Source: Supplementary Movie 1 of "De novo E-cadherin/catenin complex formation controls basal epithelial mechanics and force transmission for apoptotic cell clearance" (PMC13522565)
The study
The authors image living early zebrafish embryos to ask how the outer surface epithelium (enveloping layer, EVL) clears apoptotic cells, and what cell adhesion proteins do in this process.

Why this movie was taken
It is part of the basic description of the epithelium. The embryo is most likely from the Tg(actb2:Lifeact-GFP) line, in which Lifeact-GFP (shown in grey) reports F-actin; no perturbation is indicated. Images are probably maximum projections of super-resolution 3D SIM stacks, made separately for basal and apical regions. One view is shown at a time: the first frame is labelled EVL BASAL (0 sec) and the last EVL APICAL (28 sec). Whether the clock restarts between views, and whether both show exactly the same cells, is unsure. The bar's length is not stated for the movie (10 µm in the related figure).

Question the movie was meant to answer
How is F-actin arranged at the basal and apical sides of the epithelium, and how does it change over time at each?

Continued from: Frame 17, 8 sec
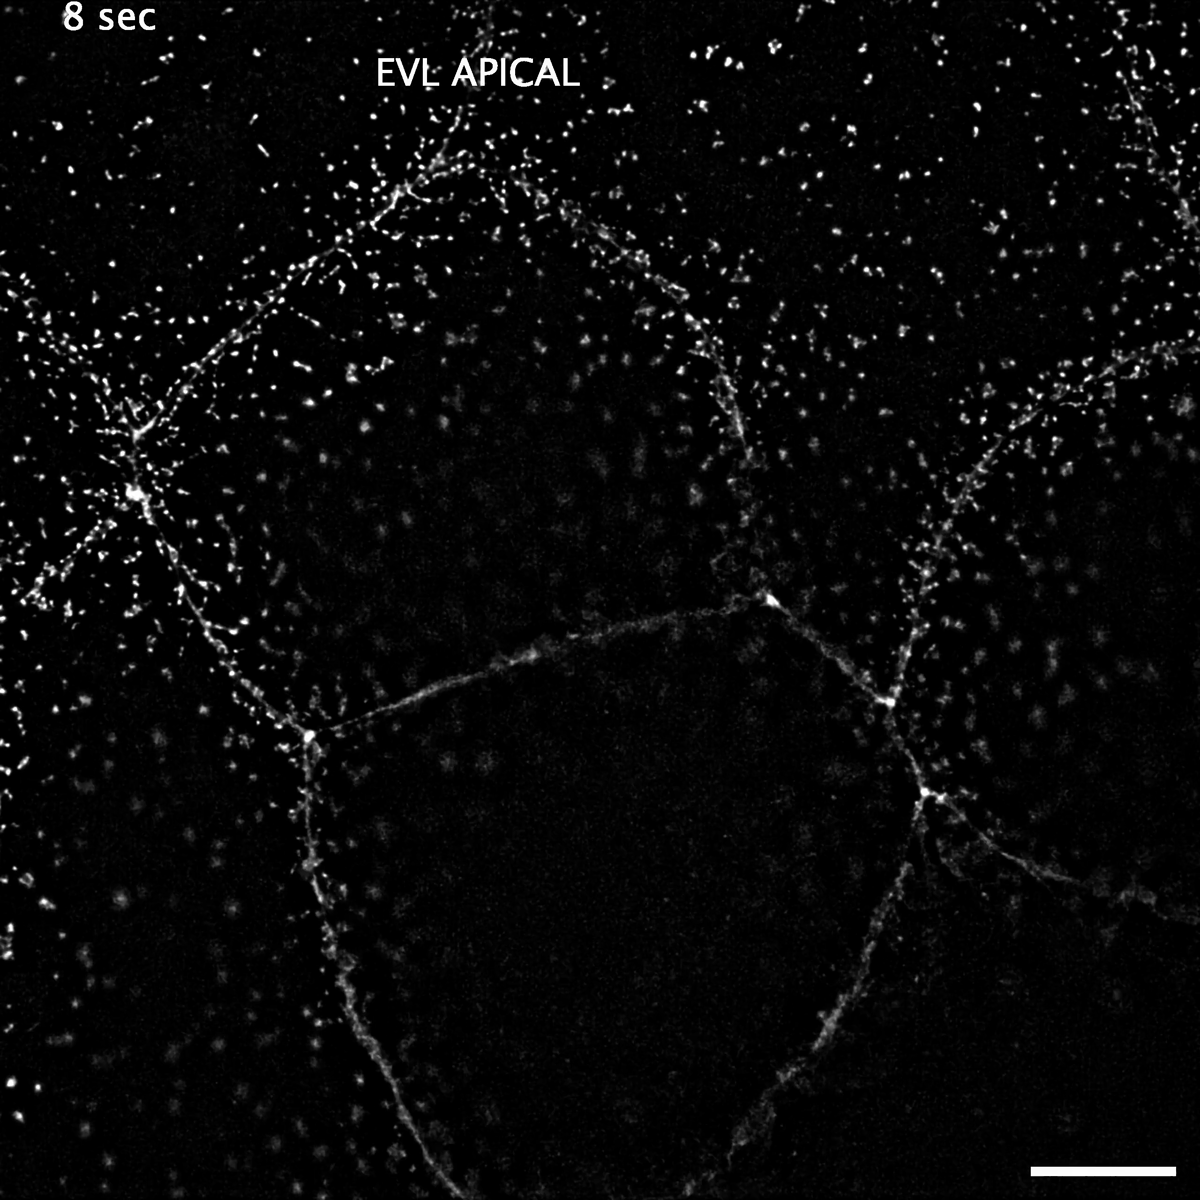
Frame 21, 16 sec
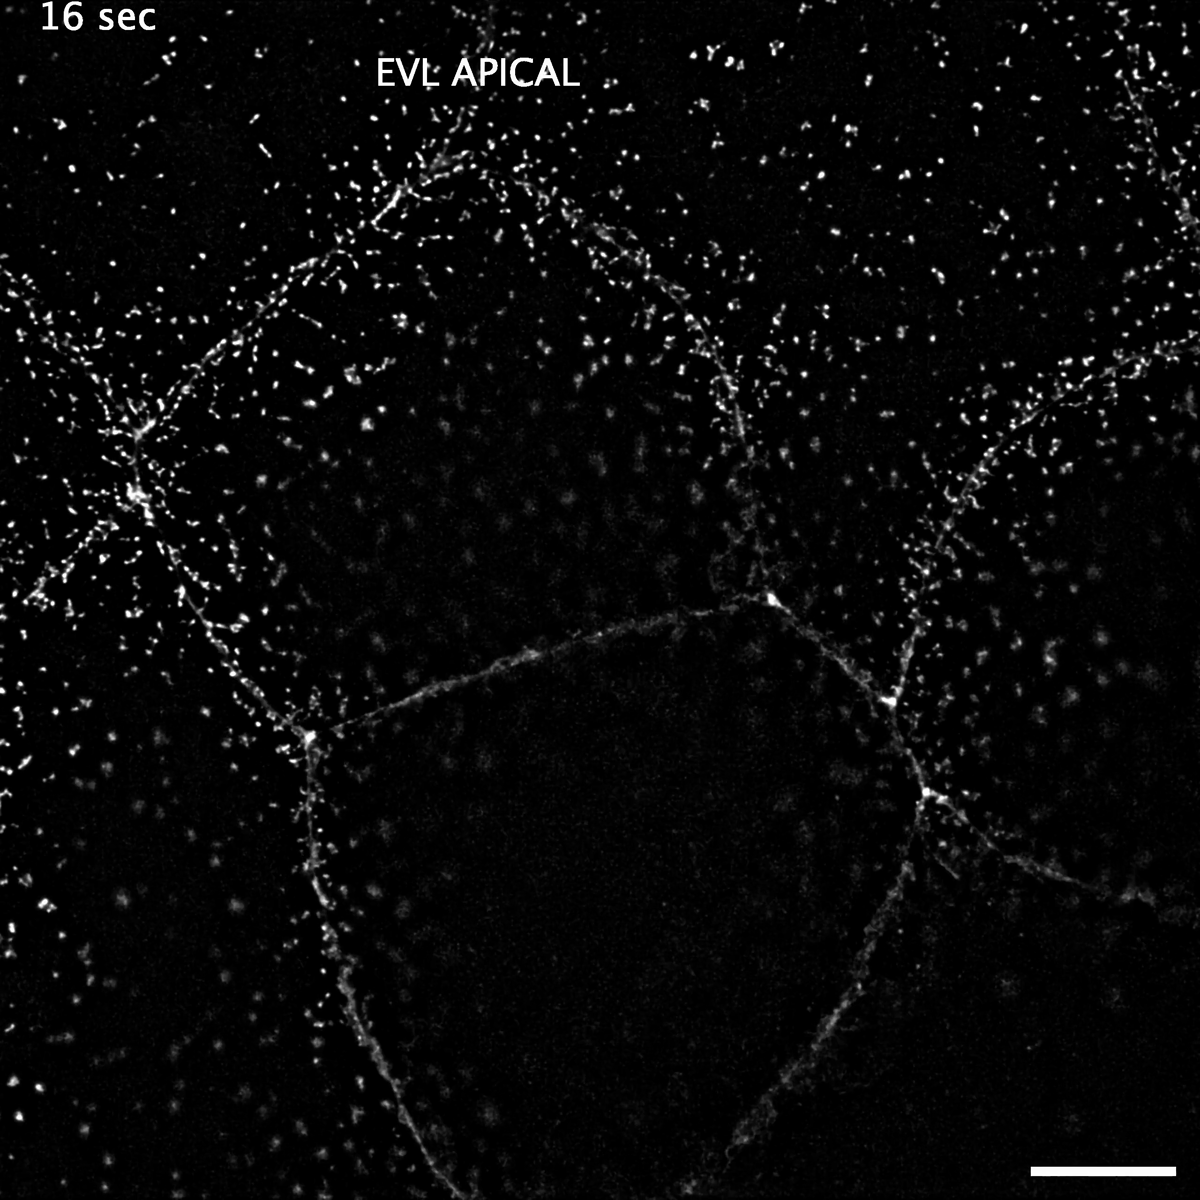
The EVL cells keep the same apical architecture for a second 8 seconds while slowly replacing its parts. In the sharply focused cells about three quarters of the original puncta can still be followed after 16 seconds; the rest have gone, and new ones keep the number steady. Near the meeting points, single dots, short rods and beaded rows remain recognisable, though many have shifted slightly. Persistence at this scale weakens the brief endocytic-patch reading and favours anchored protrusions with gradual turnover. No general merging of puncta is seen, so the beaded rows are not visibly growing into ridges here.

Faint, blurred puncta become sharper across the upper central cell, probably through a slight focus change, so its surface was not bare. The clearest local remodelling is beside two meeting points of the dimmer cells. At one, wispy actin resolves into a thin, straight spike. At the other, a small actin loop hugging the border breaks up into dots. The spike resembles a basal bundle, but it sharpens together with neighbouring apical puncta, so it may equally be an apical protrusion coming into focus.

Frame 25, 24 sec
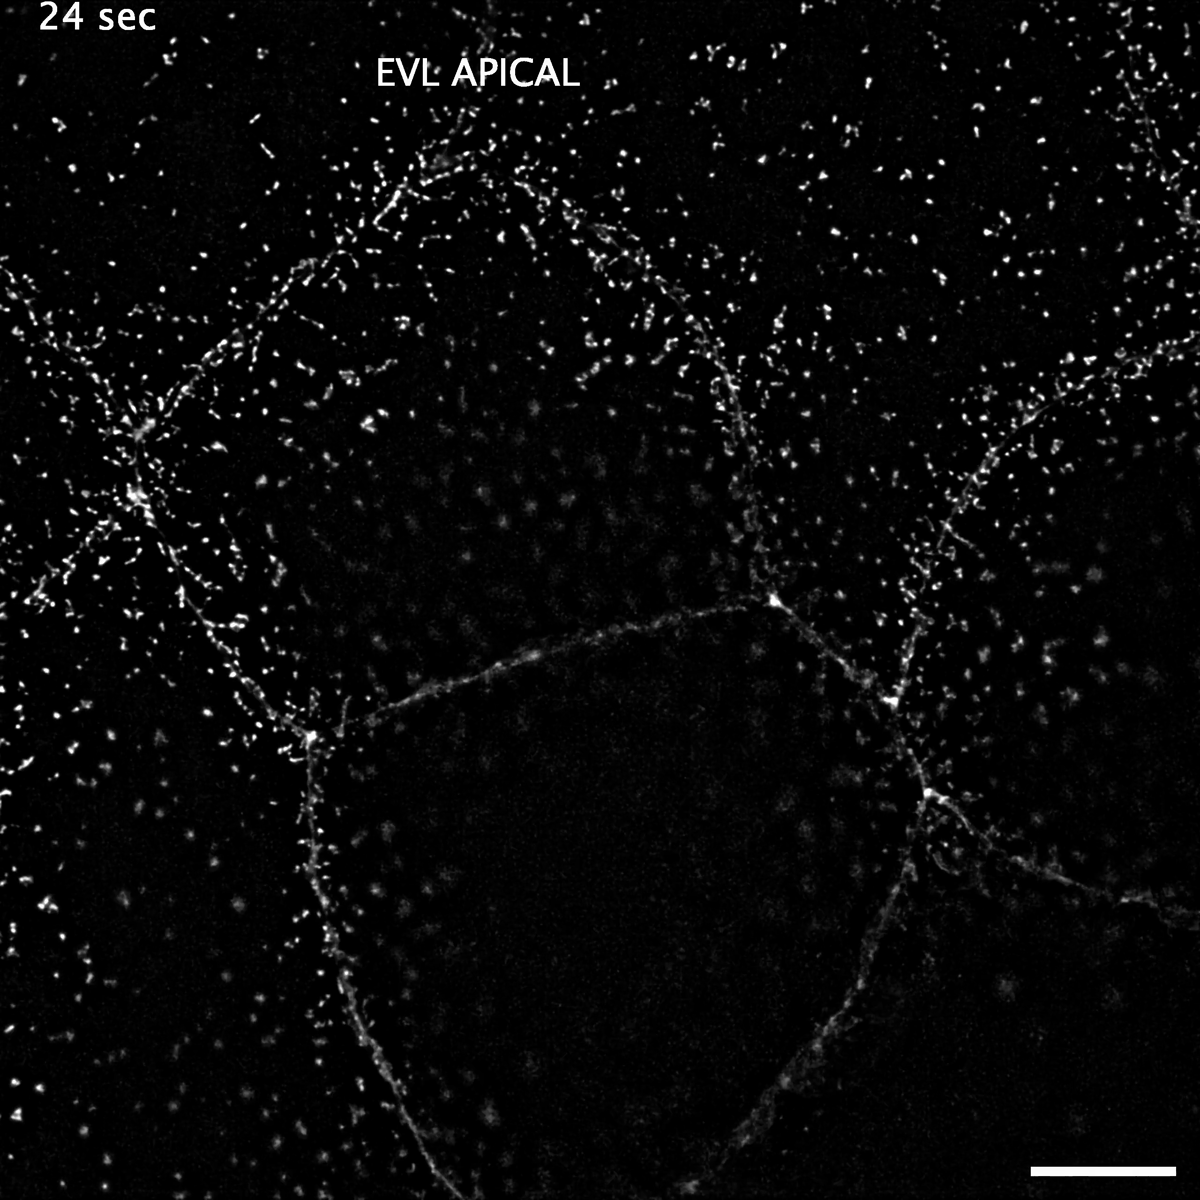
The EVL cells still hold their overall apical pattern, and about seven in ten of the original puncta can be followed for 24 seconds, beyond the roughly twenty-second life of yeast endocytic actin patches [PMC6977972]. The losses are balanced by new puncta, so this surface turns over slowly rather than standing still. Long persistence fits protrusions anchored in the apical cortex, although long-lived patches are not ruled out. The junctional network keeps its shape, with no sign of cell rearrangement.

The main local event is growth of a rod. At a meeting point across the central cell, a short rod that had stood apart from the border lengthens from about 1 to nearly 3 µm, if the bar is 10 µm, and joins a spot on the border; its outer tip stays put. Focus is improving there, so part of the rod may have come into view, but the joining shows that apical structures can link end to end. Beside the other dim meeting point, the straight spike bends and opens into a narrow, two-stranded loop. It might be a flexible lateral or basal protrusion, or a small apical fold now better focused.

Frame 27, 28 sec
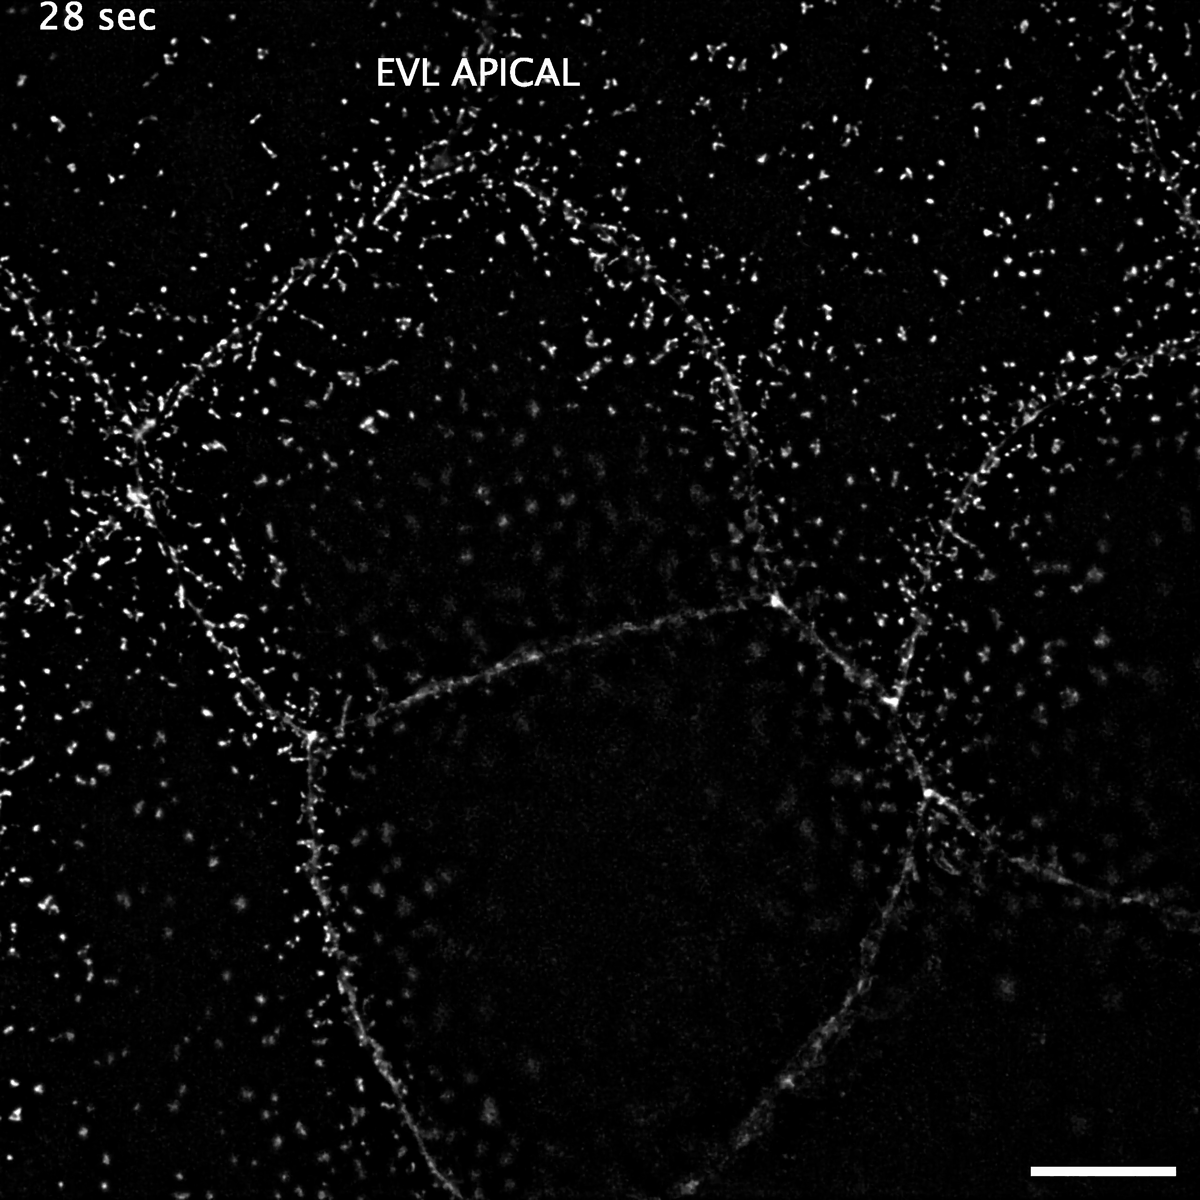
The EVL cells make no clear apical rearrangement in these last 4 seconds. Over the full 28 seconds, nearly two thirds of the sharply focused puncta can be followed, while the rest were lost and a similar number appeared. The junctional lines and meeting points hold their shape. Together this best fits short protrusions anchored in the apical cortex and replaced gradually, although Lifeact-GFP cannot show whether filaments turn over within them.

Beside one dim meeting point, the lengthened rod stays joined to the border, so the link was not a momentary flicker; across the central cell, the narrow loop remains near its junction, its two strands slightly further apart.

The apical pattern changes about as much in 28 seconds as the basal pattern does in 8. The EVL therefore appears polarised in actin dynamics as well as form: a slow outer surface and a faster inner one, although focus shifts and fading inflate the basal change. Mobile basal actin could help it probe for apoptotic cells. That role remains a guess, since neither view shows uptake and they may show different cells.

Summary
The EVL is a single-layered sheet that must hold together while its inner face meets deep cells and, potentially, apoptotic cells. Lifeact-GFP shows that its two faces organise F-actin differently. Basally (0–44 s), a fine mesh spans the cells, while bright bundles root along borders and at meeting points. Within seconds these bundles fanned, gathered by 16 s, splayed into a few thick spikes by 32 s, and loosened into thinner ones by 44 s. One bundle pivoted and then held still, as a flexible, base-anchored filopodium might. Smooth outlines around mesh-poor areas became clearer but did not shrink.

Apically (separate clock, 0–28 s), thin junctional lines outline polygonal cells and puncta dot their surfaces. Nearly two thirds of the sharply focused puncta could be followed throughout, while losses were balanced by new puncta, probably as anchored protrusions that are slowly replaced. Beside dimmer borders, one rod lengthened and joined the border, and a spike curled into a narrow loop. No apoptotic-cell contact or engulfment was evident; since the study's companion movies follow engulfment over minutes, such short views would seldom catch it.

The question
The movie answers this partly. It shows arrangement clearly: basal F-actin forms a mesh plus long, splayed bundles (basal 0 s), whereas apical F-actin forms junctional lines plus puncta (apical 0 s). It also shows a difference in dynamics: basal bundles regroup between 0, 16, 32 and 44 s, while about 88, 77 and 64 percent of focused apical puncta can be followed to 8, 16 and 28 s. The focused apical pattern changes in 28 s about as much as the basal pattern does in 8 s, though basal fading and focus shifts exaggerate the gap. It does not show filament turnover, because a stable shape can hide it. Whether the bundles belong to EVL or deep cells, whether both views show the same cells, and what the bundles do remain unresolved.

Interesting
1. Basal bundles repeatedly share roots at apparent cell meeting points, even as their free parts rearrange. Junctions may concentrate actin nucleators or cross-linkers there. EVL cells are known to send basal protrusions beneath their EVL neighbours [PMC2700972], so the bundles may serve spreading and adhesion as well as probing. I am confident of the pattern, unsure of cause and role. Mosaic Lifeact would identify the owning cell; junction and formin markers, with local ablation, would test the link.

2. Smooth ovals about 15–20 µm across (if the bar is 10 µm) surround mesh-poor basal areas. They are faint early, clearest at 32–44 s, and do not shrink. Deep cells or nuclei may displace cortical actin, so contact from below could pattern the sheet. A much smaller outline at the field edge, about 6 µm, could be a bleb, a cell tip or a corpse. Confidence is low to moderate. Membrane, nuclear and apoptosis markers in full 3D stacks would distinguish these from phagocytic cups.

3. Apical puncta crowd beside borders and form beaded rows, and one rod links end to end with a border spot by 24 s. Apical EVL puncta contain Arp2/3 and precede microridges [PMC6704121], which later form when such pegs coalesce [PMC7535935], so they may be early precursors. Slow turnover is clear; identity is moderately likely. Arp2/3 inhibition would not separate them from endocytic patches, whose actin also depends on Arp2/3 [PMC6834286]; clathrin and membrane markers, electron microscopy and hours-long imaging would.

